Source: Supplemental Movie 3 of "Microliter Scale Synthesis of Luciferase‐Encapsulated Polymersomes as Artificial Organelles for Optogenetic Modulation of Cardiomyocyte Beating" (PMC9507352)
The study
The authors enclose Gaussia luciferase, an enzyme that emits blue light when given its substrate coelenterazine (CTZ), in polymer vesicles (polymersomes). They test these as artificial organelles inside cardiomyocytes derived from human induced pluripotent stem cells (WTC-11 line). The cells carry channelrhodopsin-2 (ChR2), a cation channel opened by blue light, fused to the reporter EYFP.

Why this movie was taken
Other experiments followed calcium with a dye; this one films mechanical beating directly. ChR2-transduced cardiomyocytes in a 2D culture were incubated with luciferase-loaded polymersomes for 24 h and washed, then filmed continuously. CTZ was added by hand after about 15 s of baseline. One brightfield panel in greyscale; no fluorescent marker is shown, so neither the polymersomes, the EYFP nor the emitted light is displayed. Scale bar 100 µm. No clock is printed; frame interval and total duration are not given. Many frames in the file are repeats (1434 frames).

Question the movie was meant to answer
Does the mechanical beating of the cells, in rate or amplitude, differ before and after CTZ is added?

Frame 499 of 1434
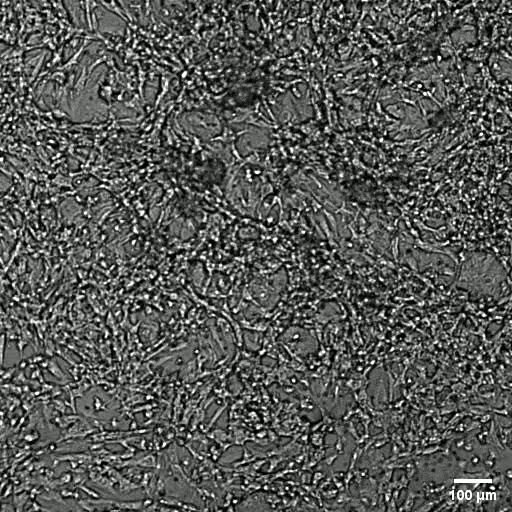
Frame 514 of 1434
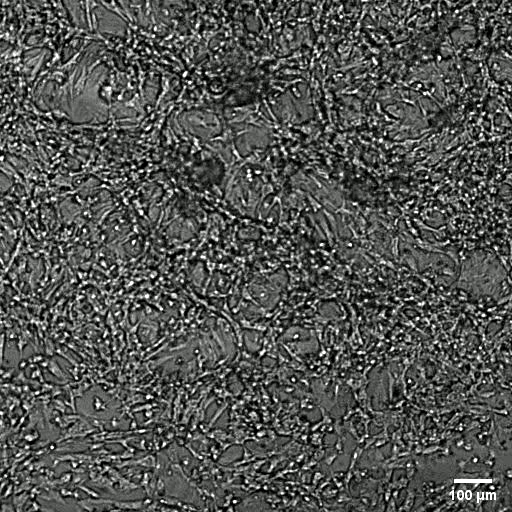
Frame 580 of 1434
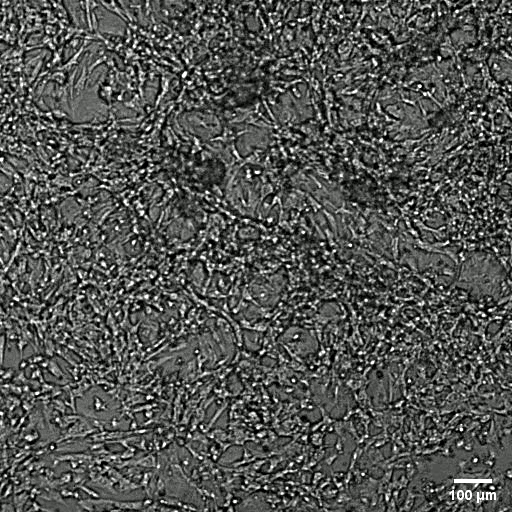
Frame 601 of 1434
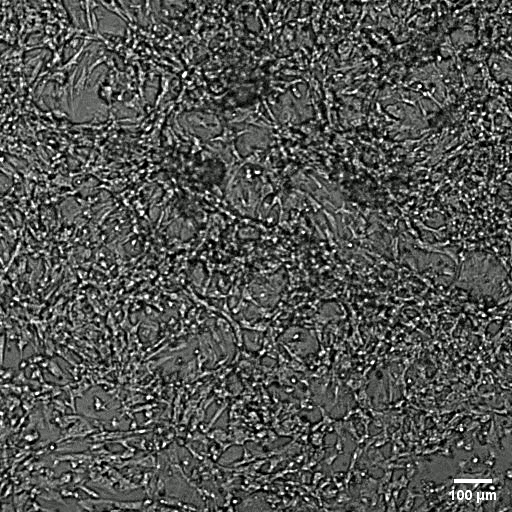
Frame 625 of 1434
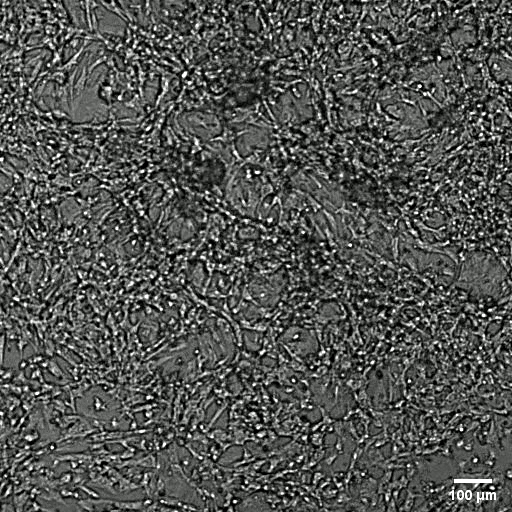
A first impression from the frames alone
Beating accelerates abruptly about 2 s after the probable CTZ addition. The frame measurements in my notes give fifteen baseline beats every 32.3 ± 0.5 file frames. The intervals then become about 22, 25, 25 and 27. The first shortened interval, a third below baseline, is already the shortest, so the onset looks like a step and not a gradual ramp. No contracture, skipped beat or split rhythm appears, so the pacemaking region seems to fire earlier while the sheet stays coupled. Inference: luciferase light opens ChR2 and adds inward current during diastole. A step onset needs CTZ to reach enough polymersomes within one beat, or the pacemaker to respond only above a threshold. Temperature, solvent or flow remain possible because the movie shows neither light nor voltage.

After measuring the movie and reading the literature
Heart-cell beating quickens abruptly after the substrate
In the one filmed sheet, about two seconds after the light-making substrate was pipetted in, heart cells jumped from 0.74 to 1.1 beats per second and slowed back over about ten seconds, which the paper itself plots in Figure 4E.

What is missing comes first: this is one brightfield recording of one sheet, with no vehicle, no-luciferase or no-ChR2 movie and no light or voltage trace. The timing can be measured; the cause cannot be shown from it.

The timing is as the first reader said. With the shading of the pipetted drop removed, all 44 beats can be timed. Fourteen baseline intervals average 32.3 ± 0.52 file frames. The addition appears at frame 502. Two near-normal intervals of about 31.5 frames follow, then 21.6, 25.8, 24.6, 27.2 and a gradual return. The first eight of eight are shorter than any of the 14 baseline intervals, and all 16 image blocks show the same drop. Simulated frame loss would have been visible in the later cycles, though the shortest cycle cannot be tested that way.

This is already published. Figure 4E plots the same curve: about 0.74 Hz, then 1.1 Hz as the first point after coelenterazine, then decline. At 24 file frames per second my ten values agree within 0.015 Hz. The text reports acceleration for at least 5 s and near-instant calcium responses. What remains is minor: the grey bar hides one beat, so the paper does not show that the interval after it was still near normal. The acceleration starts about 1.6 to 2.5 s after the first visible disturbance.

Light opening ChR2 is the likeliest cause, about 80%. By eye, calcium traces show sustained acceleration in 6 of 6 loaded ChR2 recordings and in none of 8 controls; LED light also accelerates these cells. 

Evidence against a simple version: about 5 of the 8 controls show one early beat at the addition, so handling may contribute to the first short interval. Several of the 6 loaded calcium recordings speed up gradually or late, so the step is not a rule of the system. The light stays nearly flat for a minute in Figure 3C and holds a plateau in Movie 2, while the rate here decays with a 4 s time constant. Most calcium recordings stay fast for longer, so this quick return may be particular to this sheet. ChR2 desensitisation, accommodation and a pacemaker threshold are untested inferences. Late intervals are about 4% longer than baseline in 16 of 16 cases, in line with the slight slowing the paper reports in controls.

The effect is real in this sheet and already plotted by its authors. Interest is low.

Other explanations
1. Handling transient (fluid, temperature, touch) from hand-adding 100 µl: about 15% as main cause, more likely as a contributor to the first short interval. For: one early beat at the addition in about 5 of 8 control traces (Fig 4B and 4D GLuc, S21A #1, S21C #2, S22A; by eye); rate decay here is faster than light decay; no brightfield control. Against: the control early beats are single, whereas 8 consecutive intervals are short here; two near-normal intervals come first.
2. CTZ acting without light: about 3%. Against: 0 of 2 such controls (S22A,B) accelerate for more than a beat.
3. Missing frames: about 2%. Test: deleting three distinct frames from late diastole in 11 baseline cycles gave signal steps of 0.06-0.10; the tested post-addition cycles gave at most 0.05. The shortest cycle has no late diastole to test and is untested this way. Its relaxation is smooth, and the gradual recovery argues against a gap. Isolated image blips near frames 241 and 721 cause no timing change.
4. Beat hidden by the disturbance: excluded, all expected beats found.

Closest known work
PMC9507352 (opened): nearest known; same recording, same curve, same mechanism. Left as new: only the near-normal interval hidden by the grey bar. 
PMC3609769 (opened, passages): luciferase-channelrhodopsin fusions; CTZ gives inward current with the light's time course, none with ChR2 alone; with VChR1 in neurons, a small depolarisation raises firing. Differs: neurons and cell lines, fused enzyme, no beating. 
PMC9054908 (abstract only): subthreshold light modulates cardiac electrical dynamics; not bioluminescence.

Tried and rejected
Raw frame difference was unusable during the addition; replaced by shading-corrected projection. Hidden or skipped beat: none of 44 missing. Regional decoupling: none in 16 blocks; sub-frame wave direction was not tested. Missing-frame simulation: against a gap where testable, not informative for the shortest cycle. Half-width and relaxed-level changes set aside because of drift. Movie 2 has no stated frame interval, so its decay is not given in seconds. Movie 1 gave nothing usable for beating. Calcium and control traces were read by eye from figures, not digitised. Searches for perturbation-driven rate rises found nothing useful.

